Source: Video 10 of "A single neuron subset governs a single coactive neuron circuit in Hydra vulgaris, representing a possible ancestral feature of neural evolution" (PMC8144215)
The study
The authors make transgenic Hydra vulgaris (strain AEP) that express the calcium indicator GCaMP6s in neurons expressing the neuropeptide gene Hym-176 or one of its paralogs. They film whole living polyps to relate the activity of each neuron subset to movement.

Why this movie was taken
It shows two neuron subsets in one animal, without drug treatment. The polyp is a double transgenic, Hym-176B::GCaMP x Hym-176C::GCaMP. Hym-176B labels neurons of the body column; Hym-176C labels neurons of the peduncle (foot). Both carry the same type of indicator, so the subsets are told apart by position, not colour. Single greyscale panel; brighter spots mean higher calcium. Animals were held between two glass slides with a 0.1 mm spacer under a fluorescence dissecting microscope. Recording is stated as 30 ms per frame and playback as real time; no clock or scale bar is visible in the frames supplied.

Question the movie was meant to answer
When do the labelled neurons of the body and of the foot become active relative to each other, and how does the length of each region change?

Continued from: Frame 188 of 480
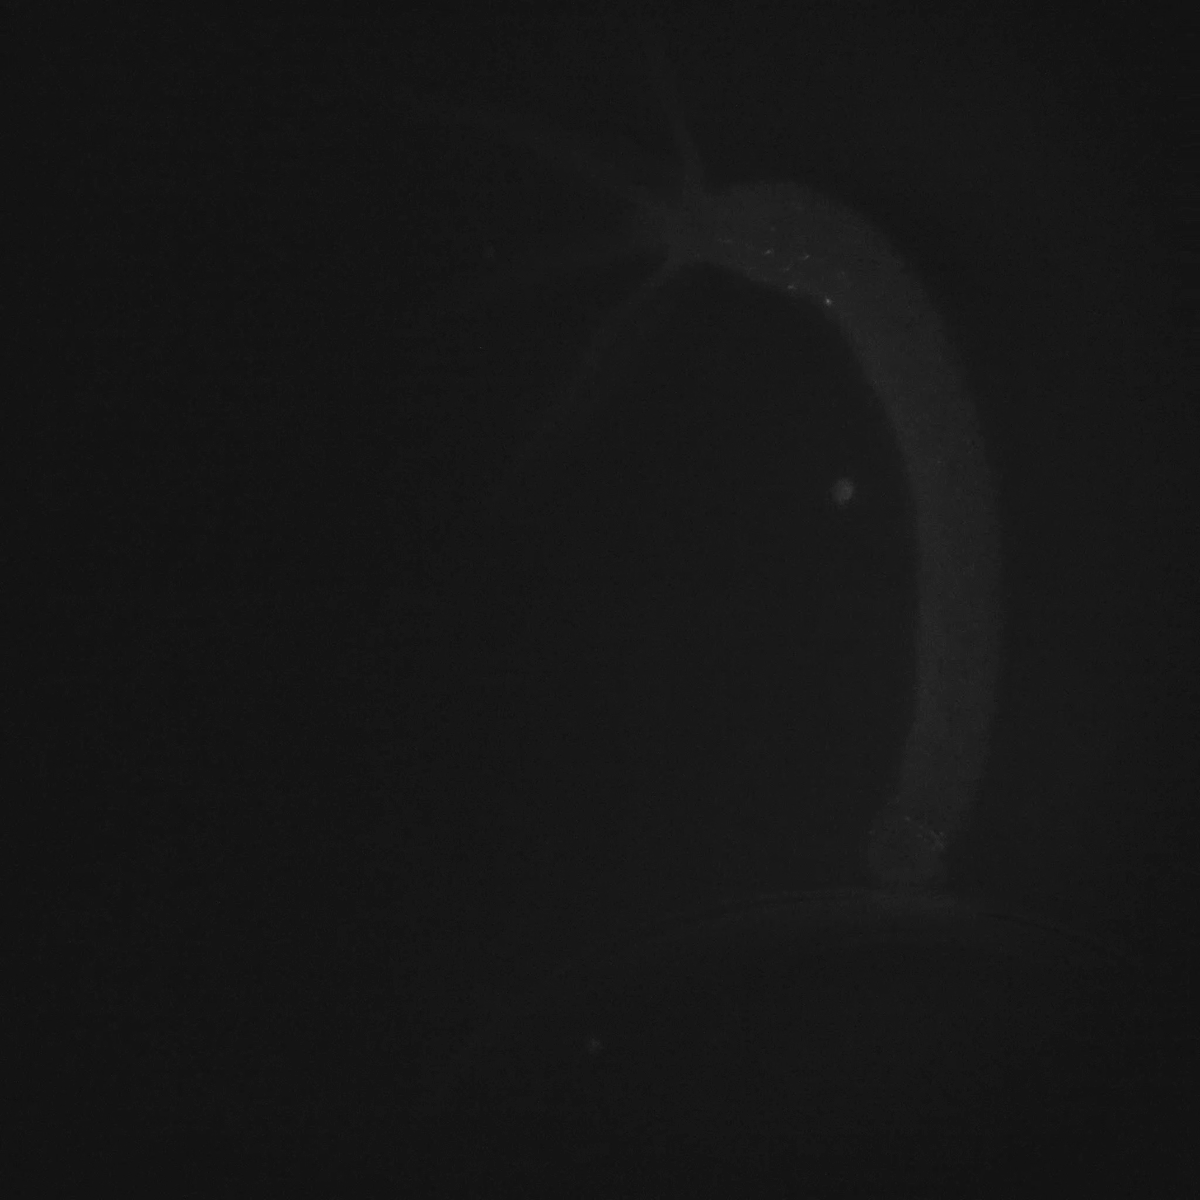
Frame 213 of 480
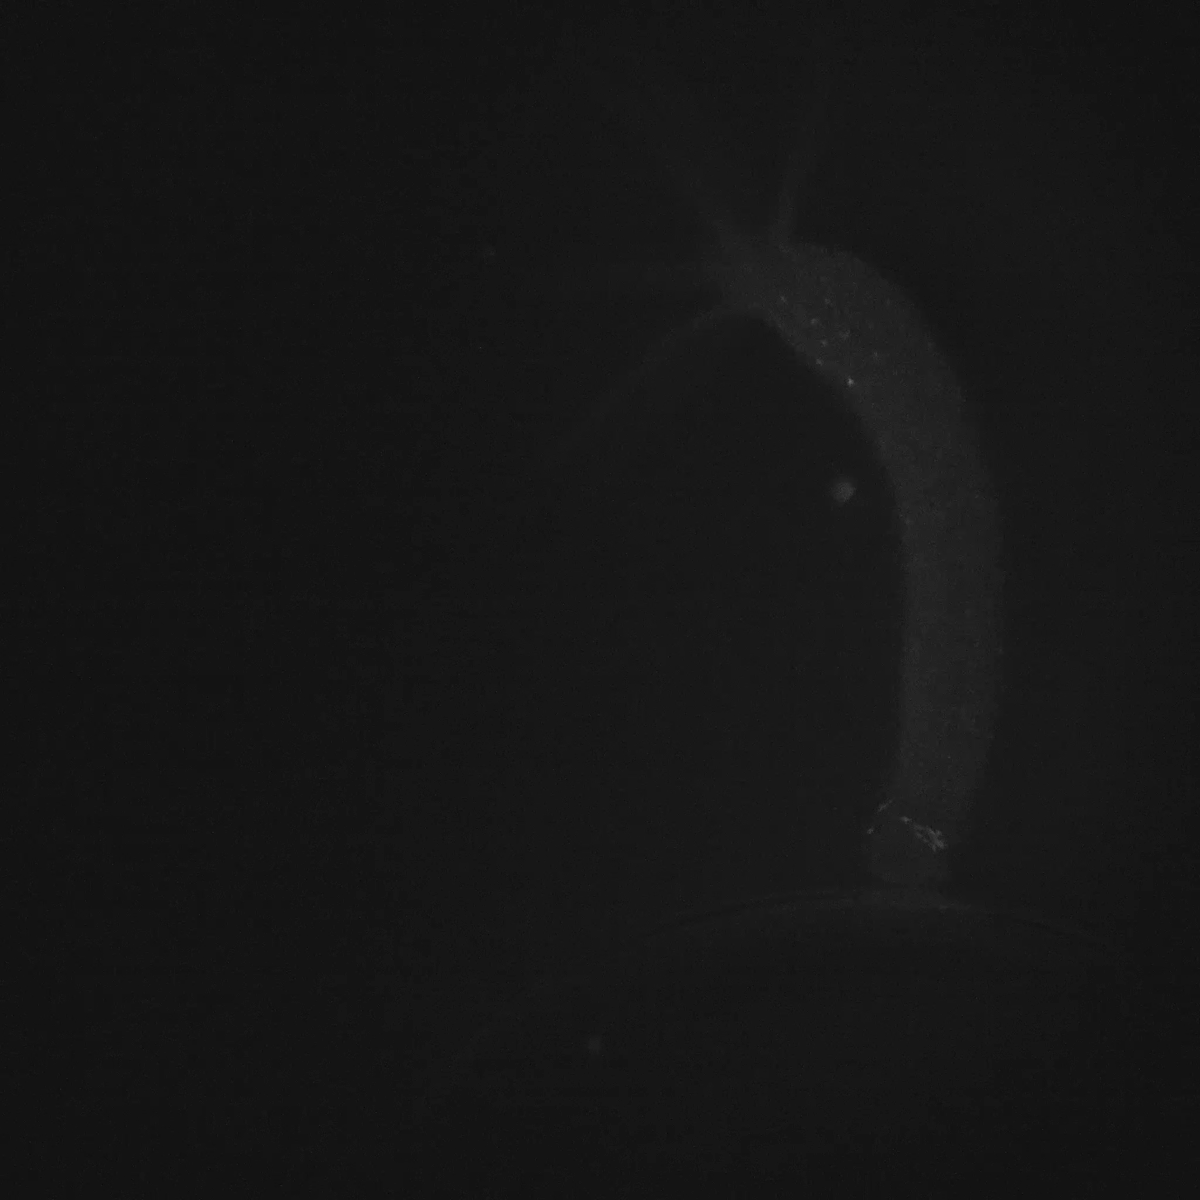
The polyp now contracts sharply, roughly three times faster than in the opening second, as both labelled regions become more active. After a pause of roughly 0.3 s, the tracked upper-body cell is drawn about 14% closer to the foot, nearly all of it in the last half second. The sideways swing almost stops and the mid-column thickens by about a sixth, as expected when longitudinal muscle shortens a fluid-filled tube.

The Hym-176C neurons in the peduncle brighten again as shortening begins, on both flanks and in the same positions as before, with signal nearly tripling in about 0.3 s, so this is a new rise rather than leftover calcium. Below the head, the probable Hym-176B cells also become clearer, and extra faint points appear across the upper and mid-column wall over the next 0.1–0.3 s. This fits a shared contraction-burst drive; in other work Hym-176C peduncle neurons belong to that circuit (PMC11452936). The foot rise is detectable slightly before the body rise, but the body signal is weak and the moving wall may hide or expose cells, so I would not rank the two onsets on it.

The peduncle cells keep their distance from the base, so the visible shortening is in the body column.

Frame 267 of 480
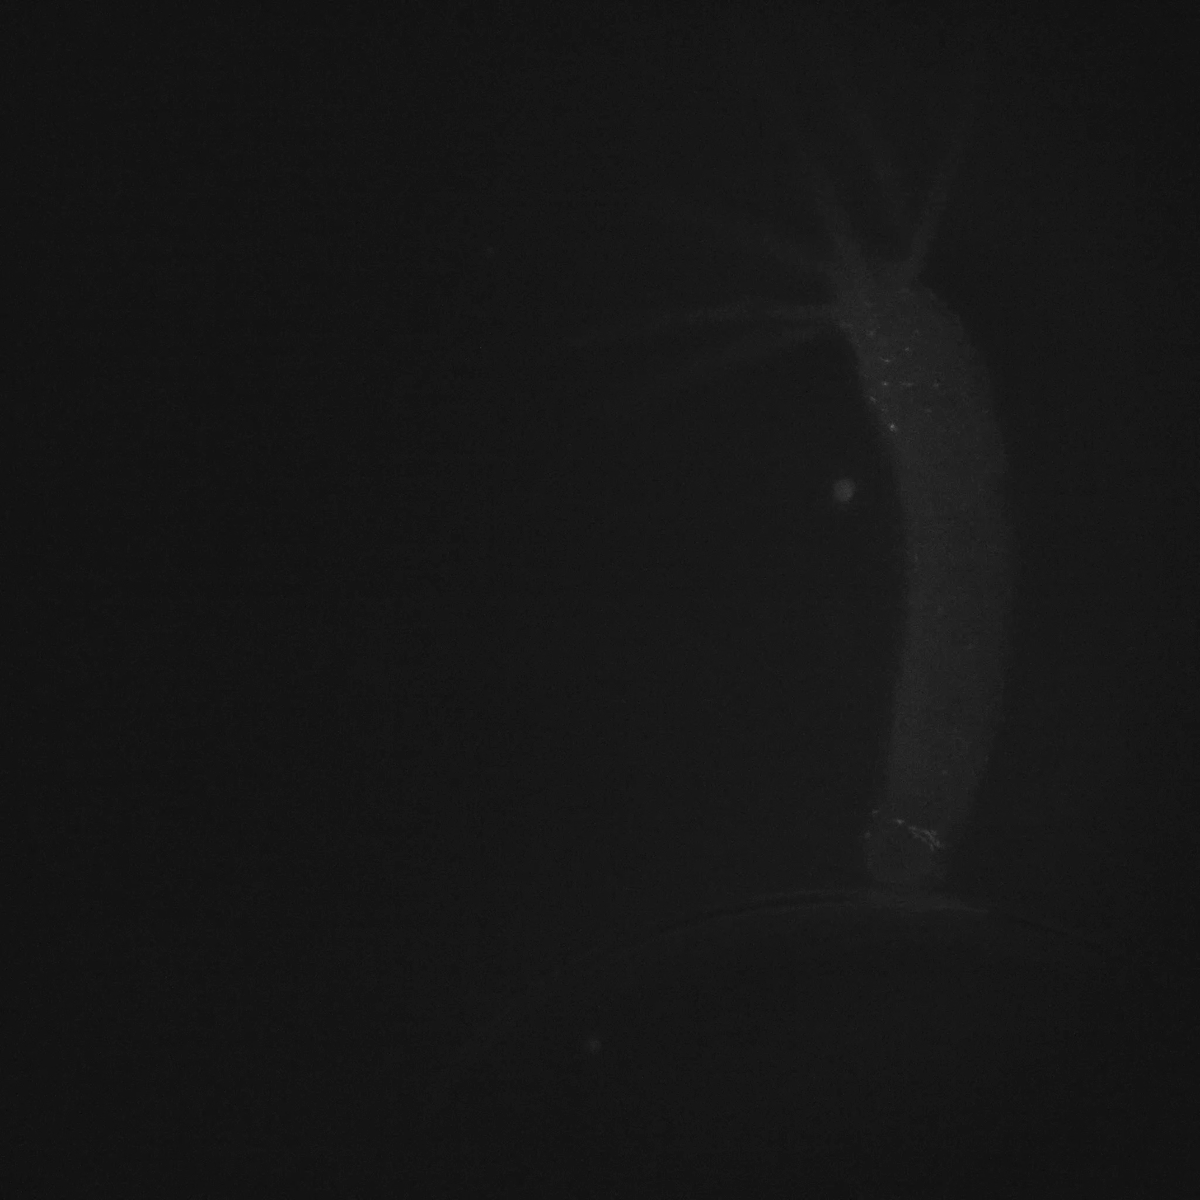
The contraction has run its course within about half a second and gives way to slow creep, so the strong pull was a brief pulse. The tracked upper-body cell comes about 10% closer to the foot over this roughly 1.6 s, three quarters of it in the first 0.5 s. The mid-column thickens by about another tenth, as expected when fluid is displaced sideways.

Meanwhile the hook below the head opens steadily, carrying the head upright above the column. Tension has probably become more even around the circumference, though elastic recoil could also straighten it. The straightening means shortening is real and not a product of bending. The tentacles remain extended, so the contraction does not involve them visibly.

The probable Hym-176B cells below the head stay visible, with a few more faint points nearby, but I see no front moving down the column. The Hym-176C neurons peak early in the interval and then fade steadily, by about a quarter, with no second rise, so their calcium is clearing while the body creeps. Slow GCaMP6s decay could sustain both signals after firing ends. The peduncle cells settle very slightly toward the base, too little to call peduncle contraction.

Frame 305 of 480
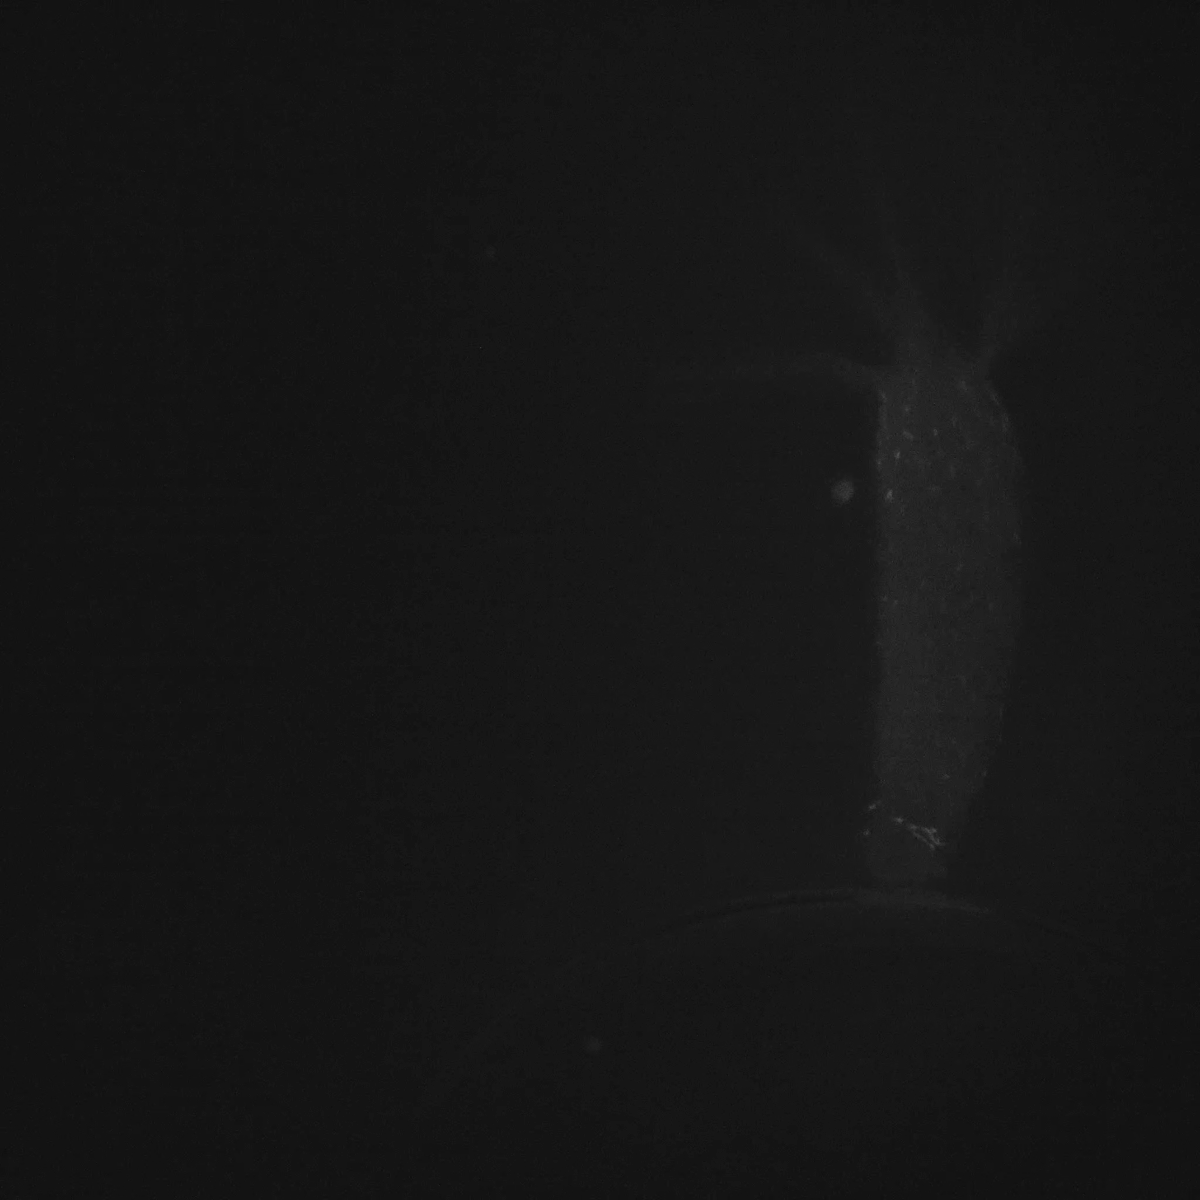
A second, stronger contraction pulse begins, and the body-column neurons are now recruited more widely. For about 0.75 s the polyp only creeps, with the tracked upper-body cell coming about 3% closer to the foot. It then draws in by another 11% or so over the last 0.4 s, still accelerating at the end. The mid-column thickens by roughly a third as longitudinal muscle displaces the gut fluid outward, and the whole head is pulled down.

As the fast phase starts, probable Hym-176B cells brighten below the head, with new points on the opposite flank and a few down to mid-column. The Hym-176C cells brighten within the same 0.2 s, so a shared drive onto both subsets is likely; I cannot say which leads. Stretching and thickening of the wall may expose some cells, but would hardly brighten both regions together.

Two pulses separated by creep resemble the contraction bursts known from other work. The peduncle cells keep their distance from the base, so despite its active neurons the peduncle has not visibly shortened.

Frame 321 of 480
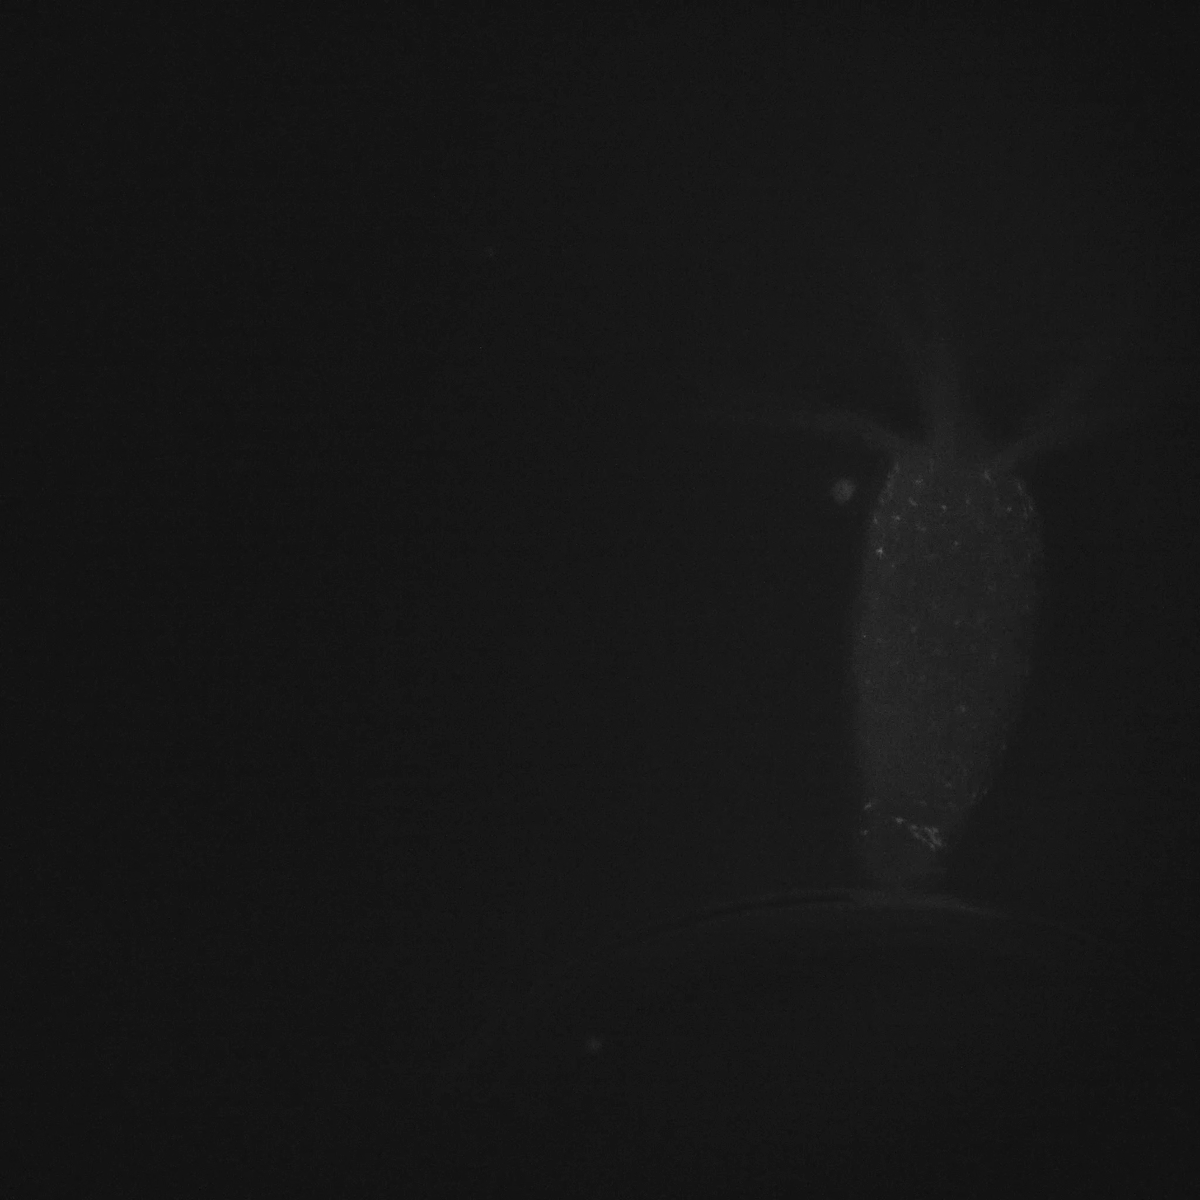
The second contraction pulse carries on and then slows, with the body column doing the shortening while the peduncle holds its length. Over this roughly 0.48 s the tracked upper-body cell comes about 14% closer to the foot, fastest in the first 0.15 s and at less than half that rate by the end. The wall between that cell and the head shortens by about a quarter, so longitudinal muscle is pulling along the whole column, perhaps most strongly near the head. The column widens by about 30%, becoming barrel-shaped as gut fluid is displaced sideways.

Probable Hym-176B cells stay lit across the upper column, and sparse points now extend down almost to the peduncle. Some of this is compaction crowding cells together, but the distant points suggest broader recruitment. The Hym-176C neurons also stay lit, without a further clear rise, so both subsets remain active or hold lingering calcium together. The peduncle cells barely move toward the base, and the tentacles remain extended.

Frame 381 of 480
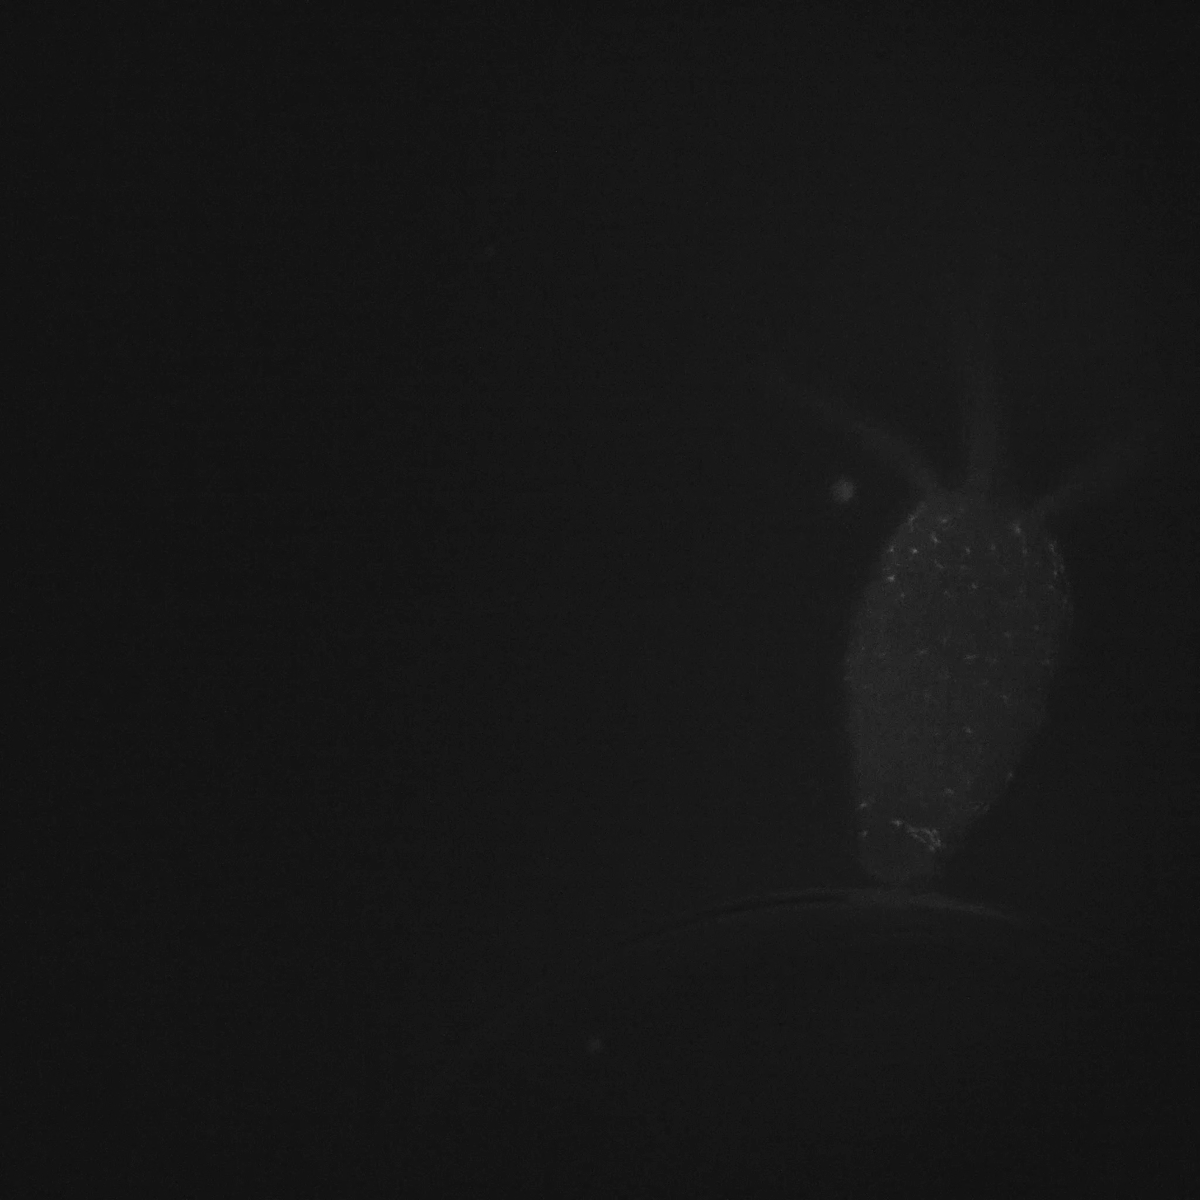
The polyp finishes its second contraction pulse, pauses, and then its body-column neurons fire again, probably opening a third pulse. The tracked upper-body cell comes about 8% closer to the foot over this roughly 1.8 s, close to half of it in the first 0.3 s. It then slows almost to a standstill, while the column widens by about a sixth around its displaced gut fluid.

During the slowdown the mid-column points fade. In the last 0.3 s, the Hym-176B cells brighten together below the head and down through mid-column and lower column. The wall has barely moved by then, so compaction or rotation can hardly explain this: it is a near-synchronous calcium rise, and the clearest evidence yet that these neurons are recruited as a group. Renewed shortening is only just detectable, so the rise may precede the pull.

The Hym-176C cells also fade by about a quarter during the slowdown and then brighten again by about a third in the same 0.2–0.3 s as the column cells. The two subsets thus rise together to within about 0.1 s, which fits a shared drive but does not say which leads. The peduncle still holds its length to within a few percent.

